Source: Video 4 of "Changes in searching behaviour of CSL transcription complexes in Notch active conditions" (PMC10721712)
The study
The authors use live single-molecule localisation microscopy in Drosophila third-instar larval salivary glands, whose nuclei are large with polytene chromosomes. They track CSL and its partners Mastermind (co-activator) and Hairless (co-repressor) in nuclei with Notch signalling inactive (Notch-Off) or active (Notch-On).

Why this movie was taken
It is an example of the raw CSL data in the Notch-On condition. Notch is switched on ectopically by a constitutively active form (UAS-NΔECD driven by 1151-Gal4) in dissected glands. CSL (Su(H)) carries a HaloTag and is expressed at endogenous level from a genomic rescue construct. It is sparsely labelled with 10 nM TMR Halo ligand, so that single molecules can be resolved as spots (greyscale, single panel, 561 nm excitation). The field is centred on a nucleus; its outline is not marked. Exposure is 50 ms; the printed clock runs from 0 to 50 s. The clip has 1001 frames, but many appear to be repeats. Scale bar 10 µm.

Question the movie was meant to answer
How do individual CSL molecules move, and how long do they stay in place, in a nucleus where Notch is active?

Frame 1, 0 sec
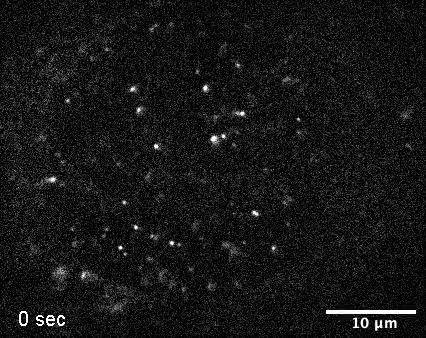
CSL is the DNA-binding protein through which Notch reaches its target genes. When Notch is off, CSL can pair with Hairless to repress them; when it is on, the released Notch intracellular domain joins CSL and recruits Mastermind to activate transcription. Here constitutively active Notch keeps that second supply line running. The salivary gland nucleus suits the question because its polytene chromosomes hold many aligned DNA copies, so each target locus presents a dense array of CSL sites. From other work, transcription factors typically alternate between diffusing, brief nonspecific contacts and longer specific binding; the experiment asks how CSL divides its time among these.

At this moment the labelled CSL molecules are scattered through the nuclear region, roughly twenty as compact spots. A molecule must stay nearly still during the 50 ms exposure to form such a spot, so these are probably held on chromatin. The fainter smears are probably CSL moving during the exposure or lying out of focus. Some spots sit in close pairs, and one is especially bright, perhaps neighbouring molecules on the same chromosome region, though no locus is marked. Most CSL is probably unlabelled, so dark areas are not CSL-free, and one frame cannot give residence times.

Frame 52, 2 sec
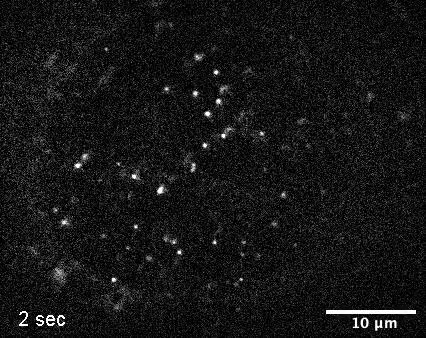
CSL is exchanging quickly across this Notch-active nucleus, while a few molecules stay put. Most of the earlier spots have gone within about 2 s and new ones have appeared elsewhere, including a loose group in the upper central part of the nucleus. Bleaching, blinking or leaving the focal plane could remove spots, but bleaching cannot create new ones, so labelled CSL is probably also arriving by diffusion and binding briefly.

In contrast, one CSL molecule beside the formerly brightest spot, another in the lower nucleus and a fainter one between them keep their positions throughout. Such immobility suggests binding to chromatin, perhaps at specific sites, although a second molecule landing on the same dense polytene array could look the same. Two others hold for the first second or so, then vanish. My earlier reading of compact spots as held CSL needs refining: many are held only transiently. The new group could mark a favoured region or be chance, and no locus label tells us which.

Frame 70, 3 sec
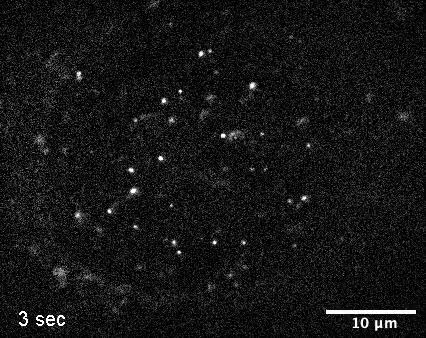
CSL keeps turning over across this Notch-active nucleus while a subset stays locked in place for the whole second. The loose group in the upper central nucleus breaks up within about half a second, so it now looks more like a chance overlap of brief contacts than a lasting hub, although mostly unlabelled CSL could still be concentrated there. The brightest spot is lost even sooner.

In contrast, five CSL molecules in the lower nucleus and one near the centre hold their positions. Their shared stability shows that the nucleus is not drifting, and it fits binding to chromatin. Hazy signal beside the central one shifts and changes shape, probably from mobile or slightly out-of-focus CSL nearby.

New arrivals also differ: several, in the middle and left of the nucleus, appear partway through and then stay, probably CSL newly captured by chromatin. Bleaching and blinking still prevent any single disappearance from being read as unbinding.

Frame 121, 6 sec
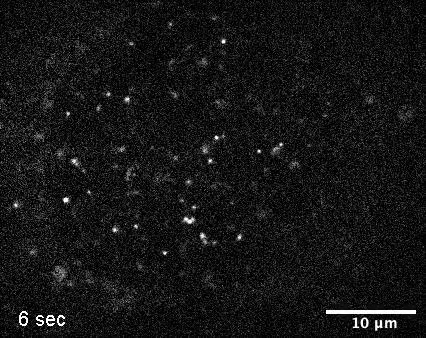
CSL binding in this Notch-active nucleus now shows a spread of dwell times, with one small region occupied repeatedly. The molecules held in the lower nucleus drop out at different moments: one fades within half a second, others soon after, but two stay in place for the whole interval. Two dim molecules right of centre appear and then stay put for about 2 s, consistent with chromatin capture.

Near the centre, the bright spot held earlier disappears, returns at almost the same position about half a second later, and is joined by a neighbour about 1.6 µm away. For roughly 1.5 s they form a short row before thinning, and as they thin, at about 5.5 s, another CSL molecule lands about 0.8 µm from the first and stays. Separate CSL molecules probably land on the same chromosome segment, perhaps favoured by clustered sites or Notch co-activators. The return could instead be one dye blinking, and without a locus label this cannot be called a Notch target. Elsewhere, most spots turn over within a second, so brief contacts still dominate.

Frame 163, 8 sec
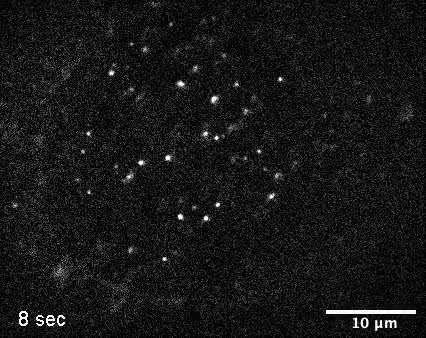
CSL dwell times in this Notch-active nucleus keep separating into brief contacts and longer holds, with several new captures in the second half of the interval. The bright lower cluster is gone within about half a second, whereas one CSL molecule near the centre and a dimmer one right of it hold position throughout, adding about 2 s to their dwell. The dim companion farther right drops out at about 7 s, so molecules captured together leave independently, or their dyes bleach independently.

Newly arrived CSL molecules, one in the upper right and several in the middle and lower nucleus, stay put for about 0.5 to 1.5 s up to now, probably bound to chromatin. One settles about 1 µm from the long-lived central molecule, modest further support for a locally favoured region.

Low in the nucleus, a steady molecule vanishes and another appears about 0.7 µm away. This could be a fresh arrival or one CSL rebinding nearby, so it should not be counted as a single dwell.

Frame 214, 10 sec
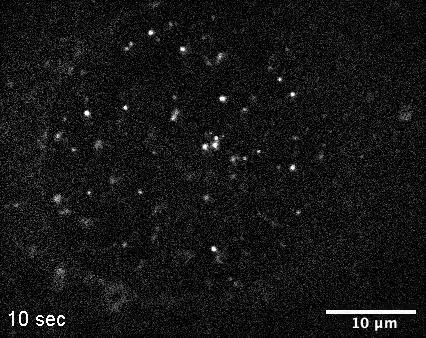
CSL keeps two behaviours side by side in this Notch-active nucleus: most contacts end within half a second, while a few molecules hold for seconds. In the left half, nearly every bright CSL molecule is replaced at each look. In contrast, the central molecule, its dim neighbour to the right, the upper-right arrival and a dim lower-left molecule hold position for the full 2 s. A new CSL molecule appears about 2 µm from the upper-right one at about 9.4 s and stays, probably newly captured by chromatin.

The steady group in the lower nucleus is lost piecemeal by about 9.7 s, again suggesting independent release or bleaching. In the upper centre, a second CSL molecule settles about 0.9 µm from a bright one. The first drops sharply to a dim remnant at about 9.7 s and is gone by about 10.3 s while the second remains, so their signals could be mistaken for one long dwell.

By 10 s two bright CSL molecules appear within 2 µm of the long-lived central one. This renewed clustering modestly strengthens the idea of a favoured chromatin region, though chance remains possible.

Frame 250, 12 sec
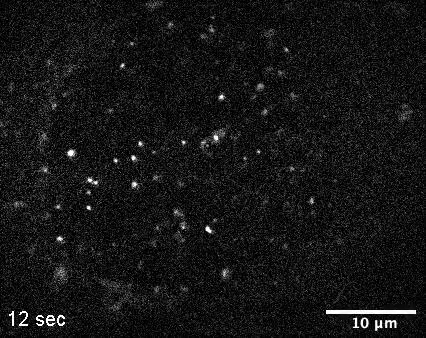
CSL's long-lived fraction keeps shrinking and being refilled in this Notch-active nucleus. The long-held central molecule keeps its position for another 2 s, as do the dim one to its right and the dim lower-left one, consistent with stable chromatin binding. The central molecule's two bright neighbours are gone within about half a second. Diffuse signal then surrounds it, probably mobile or out-of-focus CSL. Repeated visits keep a favoured region plausible, but these brief neighbours do not show lasting recruitment.

The upper-right pair stays sharp until about 12 s. One member is then lost after more than 5 s in place. The other drops to about a third of its brightness at nearly the same moment but stays at the same spot, as would happen if one of two co-located molecules left or bleached, or if it shifted out of focus. It should not be counted as released. The bright molecule above the centre vanishes and reappears at nearly the same place by 12 s. Dye blinking, rebinding or a new CSL could explain this.

In the left half, one CSL molecule settles by about 11 s and stays, and several others join by 12 s. Like the earlier upper-central group, this cluster could be chance.

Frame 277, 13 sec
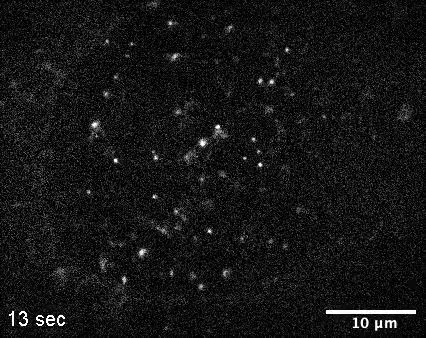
The dense left-hand group of CSL molecules comes apart over about 1.3 s, again one by one. The close pair and several neighbours go within the first half second and the brightest holds for about 1 s. By now one steady molecule and a dim one below it are the main survivors. Such scattered timing fits independent unbinding or bleaching rather than the loss of a shared hub.

The bright central CSL molecule disappears almost at once. Within half a second another settles about 1.2 µm away and stays, while a brighter signal beside it comes, goes and shifts position, probably successive or partly mobile molecules. The region is therefore occupied by replacement, which cannot count as one long dwell.

To its right, the two dim long-held molecules remain, and a new CSL molecule arrives nearby and holds for about 1 s, probably captured by chromatin. In the lower nucleus, a molecule seems to jump about 0.6 µm; nearby rebinding or exchange could explain this.

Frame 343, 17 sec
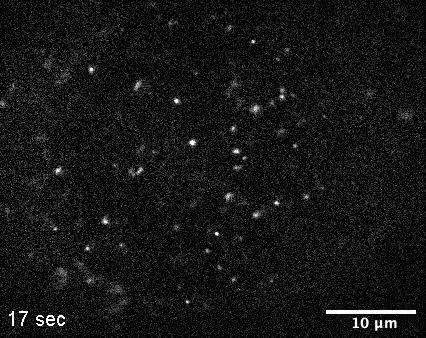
A few CSL molecules outlast many rounds of exchange in this Notch-active nucleus. The dim one right of centre that has been in place since about 4 s is lost at about 14 s, after roughly 10 s. Another dim one about 1.8 µm from it, present since about 7.6 s, and a faint one in the upper right hold position for all of the roughly 3 s. If it has not been replaced, the remaining dim one has now dwelt about 9.5 s. Both are strong evidence of stable chromatin binding, whether to a specific site or not, and they must not be joined into one longer dwell.

In the lower nucleus, a CSL molecule settles within 1 µm of one already held, and both stay for over 2 s. A third sits about 1.5 µm away between roughly 15 and 16 s, then goes. By 17 s the original has also gone while the newcomer remains, so neighbours leave independently or their dyes bleach separately.

At the centre, both bright CSL molecules are gone by about 14 s. A dim signal stays at the earlier place until about 16.5 s, probably bound CSL slightly out of focus, and at about 15.5 s a molecule settles about 1.4 µm away and remains. The region thins but is not vacated, so it stays a candidate for a favoured segment. In the left half most contacts remain brief, including a close pair seen only around 15–16 s.

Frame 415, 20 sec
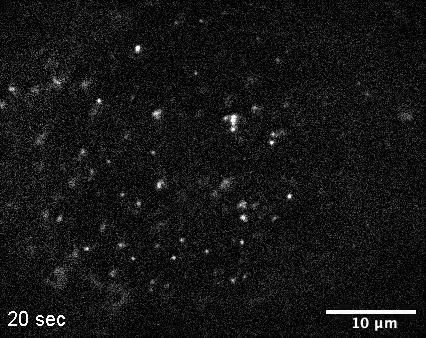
CSL in this Notch-active nucleus adds several more multi-second holds against rapid exchange. Dim molecules in the lower left, the lower nucleus and left of centre keep their positions throughout the roughly 3.5 s, as would chromatin-bound CSL. A newcomer settles about 1.4 µm from another steady molecule in the lower nucleus within half a second, and both remain. The dim molecule just right of centre, in place since 7.6 s, is lost at about 19.6 s after roughly 12 s; a signal then appears about 0.9 µm away, through nearby rebinding or exchange.

In the left half, a molecule held for about 2 s is succeeded by one about 1 µm away, with the same ambiguity.

In the upper centre, the CSL molecule that settled at about 15.5 s is still in place after some 5 s. A neighbour about 0.8 µm away stays for around 0.7 s from about 19.6 s, and by now a bright cluster lies within about 1 µm. This spot is only about 1.4 µm from the central positions occupied earlier, so the cluster adds modest support for one favoured segment. Earlier clusters dissolved quickly, however, so it does not establish a Notch-driven hub.

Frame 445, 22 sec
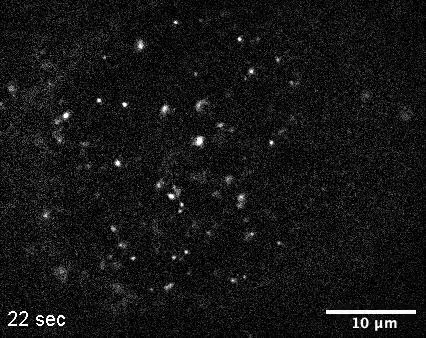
CSL's upper-central cluster falls apart rather than maturing into a hub. Within about half a second it is down to one molecule, the one in place since about 15.5 s. That molecule dims sharply at about 21.4 s, after roughly 6 s, and only faint signal lingers there until about 22 s. The cluster was therefore a short gathering around one long-held CSL molecule, weak evidence for local co-binding. Another CSL molecule then holds about 3 µm away for most of a second, and a brighter one settles about 1.5 µm beside it before the first fades. That newcomer's slight shifts could be chromatin motion or successive molecules.

In the left half, one CSL molecule holds position throughout. A second arrives about 3 µm away, and also stays for over a second, while two nearby contacts end sooner. The steady molecule left of centre is briefly swamped by a broad bright signal, probably several CSL molecules at once, but dim signal remains there afterwards.

Several lower-nucleus molecules and one right of centre also stay in place, and two molecules newly held in the upper right suggest that stable chromatin capture continues.

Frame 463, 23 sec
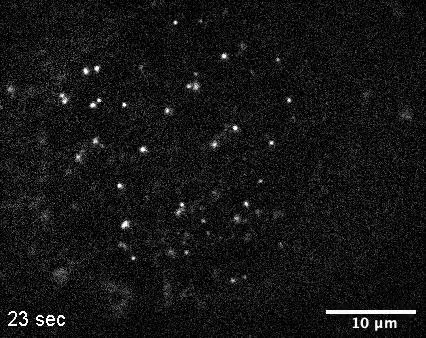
CSL capture outpaces loss over this second in the Notch-active nucleus, although brief contacts continue. The two molecules about 3 µm apart in the left half hold position throughout, as does one right of centre. At least five new arrivals, spread from the lower left to the upper centre, land at different moments and then stay for about 0.5 s or more, probably through chromatin binding. Their wide spread fits independent capture across many sites.

Near the centre, the brightest CSL signal fades within about 0.3 s. In the lower centre, CSL forms a tight trio within 1 µm for about 0.3 s, then two drop out and one remains, so proximity does not give a shared dwell. Of the upper-right pair held earlier, one disappears at about 23 s. At nearly the same moment, probably by coincidence, the other falls to about a third of its brightness but stays in place, so only one can be read as a possible release.

A ring-like signal above the centre stays fixed for about 0.8 s, as expected for immobile CSL out of focus. Some haze I took for possibly mobile CSL may therefore be bound.

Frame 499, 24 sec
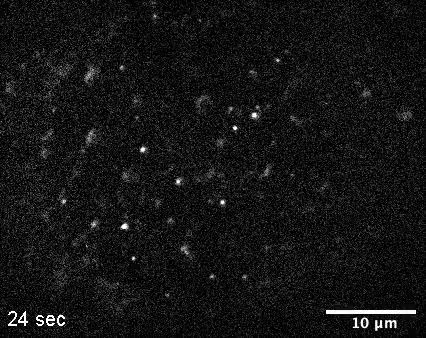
CSL loss now outpaces capture in this Notch-active nucleus, so the previous excess of arrivals was probably a short-lived fluctuation in a sparsely labelled pool rather than a sustained rise in binding. The left-hand molecules thin out unevenly: several go within about 0.3 s, new ones land and leave, and one holds for about 1 s before disappearing. Scattered exits again fit independent unbinding or bleaching.

Meanwhile, one CSL molecule left of centre, another right of centre, and dim ones in the upper right and lower left hold position throughout, as expected for chromatin binding. A newcomer in the lower centre arrives partway and stays for about 1 s.

A bright lower-left molecule vanishes for roughly 1 s, then signal returns within about 0.2 µm. Dye blinking, rebinding at the same chromatin or a different CSL could explain this, so its dwell should not be joined across the gap. Hazy signal on the left stays fixed for about 1 s, probably bound CSL out of focus.

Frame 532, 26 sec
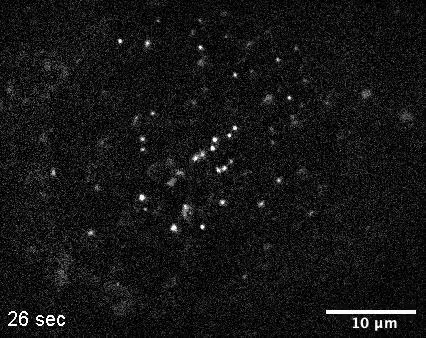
CSL molecules abruptly line up along a roughly 5.5 µm row near the centre of this Notch-active nucleus, with a shorter row about 2 µm to its side. Most of the row assembles within the last 0.3 s around one molecule held throughout and another that landed slightly earlier. The short row likewise includes a dim molecule already fixed for well over a second. So many contacts in so little space are hard to explain by independent landings, so this is the strongest sign yet of local CSL enrichment. The rows may follow a polytene chromosome or band, but without a locus marker they cannot be called a Notch target, and their persistence is untested.

Elsewhere, the lower-left group mostly disperses, while three upper arrivals hold. Left of centre, a bright CSL signal drops to a dim one at the same place and a neighbour settles about 1 µm away. The drop could be one of two co-located molecules leaving or bleaching, or a shift in focus.

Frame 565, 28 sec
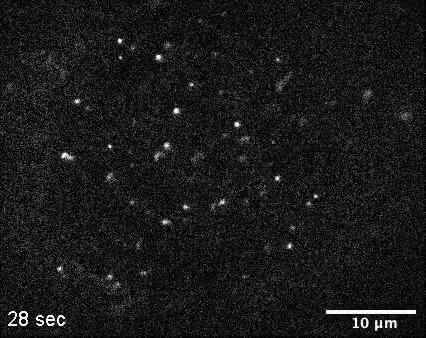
The row of CSL molecules breaks up quickly, so its local enrichment is brief, but its members behave as separate bound molecules. Three bright ones persist for about 0.3 s at unchanged places, and by 0.6 s only one clearly remains, which holds for nearly another second. A single mobile CSL molecule could not draw such a row: unbound CSL diffuses at about 2 µm²/s in these nuclei (PMC5855320), roughly 0.7 µm in one exposure, far less than 5.5 µm. The shorter row also goes, while a second row appears about 4 µm away and collapses to one spot within 0.3 s. Faint signal joins that second row's spots, so CSL moving during the exposure may contribute there. Similarly, the short streak now in the upper right is probably CSL in motion.

Stable binding continues elsewhere. CSL molecules in the upper left, upper right, right of centre and lower centre hold throughout. Two newcomers in the lower nucleus arrive by about 27 s and stay for over a second, probably captured by chromatin. Bright left-hand contacts mostly turn over within 0.6 s; one vanishes and signal returns about 0.3 µm away, by blinking, rebinding or exchange.

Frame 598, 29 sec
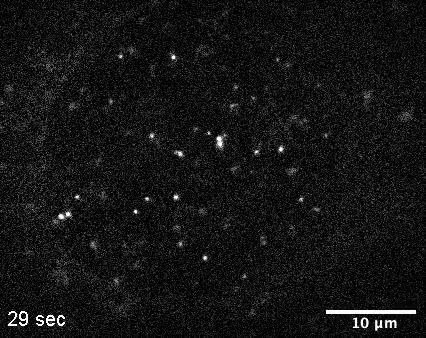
CSL in this Notch-active nucleus again pairs rapid turnover with a small stable fraction. Over about 1.6 s, only a few dim molecules, including one in the upper right, one low in the nucleus and one near the centre, keep their positions throughout, as expected for chromatin binding. The brighter lower-centre molecule is lost at about 28.6 s after nearly 5 s. Two newcomers, about 2 µm apart left of centre, land roughly 0.3 s apart and remain, probably newly captured.

Three other left-hand CSL molecules hold for about another second, then disappear within 0.2 s of each other. They had been in place for about 1.3 to 1.5 s. They are microns apart, so coincidental release or bleaching is likelier than loss of a shared site.

Near the centre, a bright CSL molecule lands at about 29.0 s, about 0.8 µm from the dim one held there, is joined by another signal within about 0.6 µm, and is still in place. Earlier clusters dissolved quickly, so this is weak evidence for enrichment, but it falls on the strip that earlier CSL molecules occupied.

An upper-left molecule vanishes for about 0.5 s and returns within 0.2 µm, through blinking, rebinding or exchange. The upper-right streak is gone within 0.3 s, consistent with moving CSL.

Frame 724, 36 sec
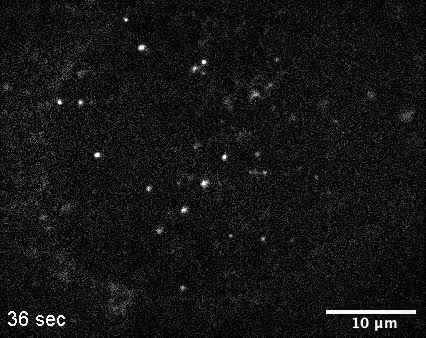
CSL in this Notch-active nucleus keeps a few chromatin holds lasting seconds against near-complete turnover elsewhere. The dim upper-right molecule is at the same place at nearly every look across the 7 s, so it is probably stably bound, though unseen exchange cannot be excluded.

Near the centre, three CSL positions in a row about 2.6 µm long stay occupied until about 33 s. The bright pair at one end dims to a single molecule and then haze, the middle one holds, and the other end brightens before all three are lost as sharp spots by about 34 s. I was too quick to treat this central group like the earlier short-lived clusters. Such shared persistence is better evidence for local enrichment, perhaps along one chromosome segment, but neither a Notch target nor cooperation is shown.

Elsewhere, an upper-central molecule holds from about 32 to 35 s. In the lower nucleus, a long-held molecule gives way by 33 s to a brighter one about 0.7 µm away, through exchange or nearby rebinding. Several newcomers there persist for 1–2 s to now, as chromatin capture continues.

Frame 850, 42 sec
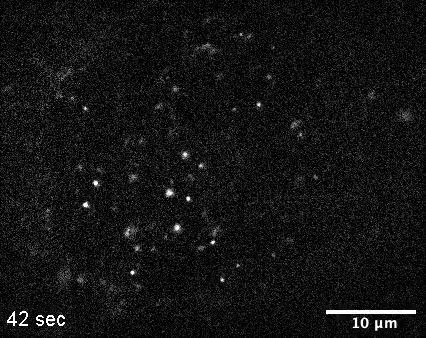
CSL keeps exchanging across this Notch-active nucleus, with one-second contacts far outnumbering longer holds. Nearly all the bright molecules in the left half and centre at 36 s are gone by 37 s, including four in a diagonal line, so that alignment shows no shared stability.

A few CSL molecules persist, probably bound to chromatin. One at the upper left lasts until about 40 s. Right of the upper centre, three gather within about 2 µm by 37 s. Two drop out over the next few seconds while the third stays until now, another case of independent release or bleaching. A dim molecule farther right keeps its place throughout.

The dim upper-right molecule stays sharp at its place until about 41.7 s, then is lost. If never replaced, it was held for about 28 s, well beyond the roughly 10 s reached by CSL tracks in other Notch-active glands (PMC11087053), so a succession of molecules at one place is possible. Two fuzzy signals at the far upper right also stay fixed, but they lie several micrometres beyond the outermost sharp CSL spots on that side, so they are probably fluorescence outside the nucleus.

By 42 s bright newcomers are scattered over the centre, their persistence untested.

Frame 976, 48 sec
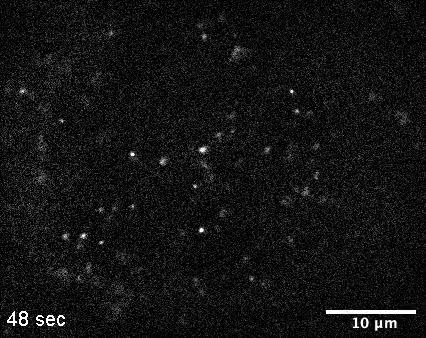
CSL still exchanges freely late in the recording, but several molecules near brief visitors hold for seconds. The bright central newcomers left open at 42 s prove mostly short-lived: all but one are gone within about 1 s, and the survivor lasts until about 44.6 s. A burst of arrivals at the upper left largely turns over by 45 s, so it too leaves no hub.

In contrast, one CSL molecule low in the nucleus, in place since 40.6 s, stays for about another 6 s and is lost only at about 48.5 s, a hold of nearly 8 s. Another at the upper left lands by 43 s and remains now. Near the centre, a dim molecule that lands at about 44.6 s beside a brighter one about 0.7 µm away outlasts it and holds until now. These are probably chromatin-bound, although one molecule replacing another at the same site would look the same.

The two far-right fuzzy signals also persist, as does the dim molecule nearer the centre. Continued new arrivals show that bleaching has not exhausted the labelled CSL.

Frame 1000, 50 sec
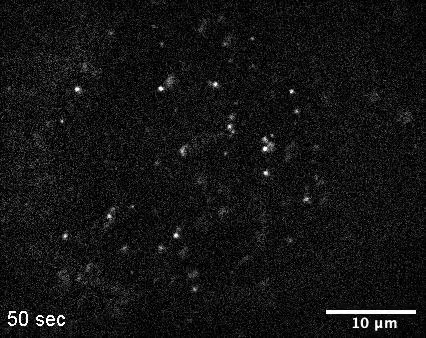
CSL ends the recording much as it began, with many brief contacts around a few steady molecules in this Notch-active nucleus. About 18 bright spots are resolved per exposure over the last 5 s, against about 22 over the first 5 s, a modest decline that bleaching could explain. In this last second or so, one in the upper right, one in the lower left and several dim ones keep their places, probably bound to chromatin. They outlast the movie, so their full dwells are unknown.

At the centre, CSL again occupies the strip used earlier: two dim molecules about 1.6 µm apart hold for about 1.2 s, and a brighter one lands about 0.7 µm from one of them at about 49.3 s and stays. A bright signal 2–3 µm away instead shifts by 0.5–1 µm between looks, probably through exchange or local movement.

At the upper left, a newly arrived CSL molecule holds for about 1 s while neighbours about 1 µm away leave within 0.6 s. Left of centre, a bright signal drops sharply but stays in place before fading, perhaps because one of two co-located molecules left or bleached, or focus changed. Right of centre, CSL gathers within about 1 µm in the last 0.4 s. Past clusters usually dissolved, so this is no proven hub. Linking these dwells to Notch requires comparison with Notch-Off nuclei.

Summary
CSL carries Notch signals to DNA, repressing targets with Hairless or activating them with the Notch intracellular domain and Mastermind. With Notch constitutively on, sparsely labelled CSL showed rapid exchange alongside a small steady fraction. Most of the spots at 0 s had gone by 2 s. Of spots seen in at least two looks, about four in five ended within a second, about 9% passed 2 s and under 2% passed 5 s, probably reflecting mostly brief chromatin binding, though bleaching and blinking shorten these times. Two dim positions right of centre were held for about 10 s (4–14 s) and 12 s (7.6–19.6 s), and one in the upper right for about 28 s (13–42 s). These were probably chromatin-bound.

Neighbours usually disappeared at different times, suggesting independent release or bleaching. Clusters at 2, 12 and 20 s dissolved quickly, as did the row at 26 s. An oblique central strip about 5 by 1 µm was nevertheless revisited throughout, through a succession of molecules, most densely before 33 s and again at 49–50 s. Bright spots fell by about a fifth over the movie, while the share of holds over a second stayed near 20%.

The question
The movie answers partly. CSL visibly mixes brief stops, most of them under a second, with holds of several seconds and a few beyond ten. The changes from 0 to 2 s show the exchange; 4–20 s and 22–28 s show the holds. Fast diffusion is mostly inferred from blur, new arrivals and rare streaks (28 s). In the companion CSL Notch-Off nucleus about 14% of such spots outlast a second, against 19% here; Notch-On Hairless gives about 9% and Mastermind about 26%. That order fits published track lengths, with Mastermind longest, CSL intermediate and Hairless shortest (PMC11087053). One nucleus each, without bleaching correction, cannot measure Notch's effect, and unseen exchange can lengthen apparent dwells.

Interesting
1. The central strip received 63 CSL visits where about 13 were expected from the nuclear average; no randomly placed strip of the same size exceeded 34. Probably one chromosome segment is favoured. Published Notch-On nuclei concentrate CSL in a prominent band at E(spl)-C (PMC5855320), but no locus is marked here, dwells in the strip are not clearly longer, and the Notch-Off nucleus has strips with similar counts. Confidence is high for enrichment, low for a Notch target. Label E(spl)-C and compare several nuclei.

2. CSL signal disappears and returns within about 0.2–0.3 µm (24, 28, 29 s). Local recapture by aligned polytene DNA copies could do this, but so could dye blinking or a different molecule. Confidence is low. Compare gap times with those of immobile HaloTag-histone carrying the same dye, or use two ligand colours.

3. Some bright signals drop to about a third of their brightness and then stay at the same place (12, 23 s), and a dim upper-right one lasts about 28 s. Co-located molecules, a focus shift or successive binding could explain this. I am confident of the drops, not their cause. Two-colour labelling and focus control would separate these. The two fuzzy far-right signals lie about 5 and 8 µm beyond the sharp spots and are probably outside the nucleus.

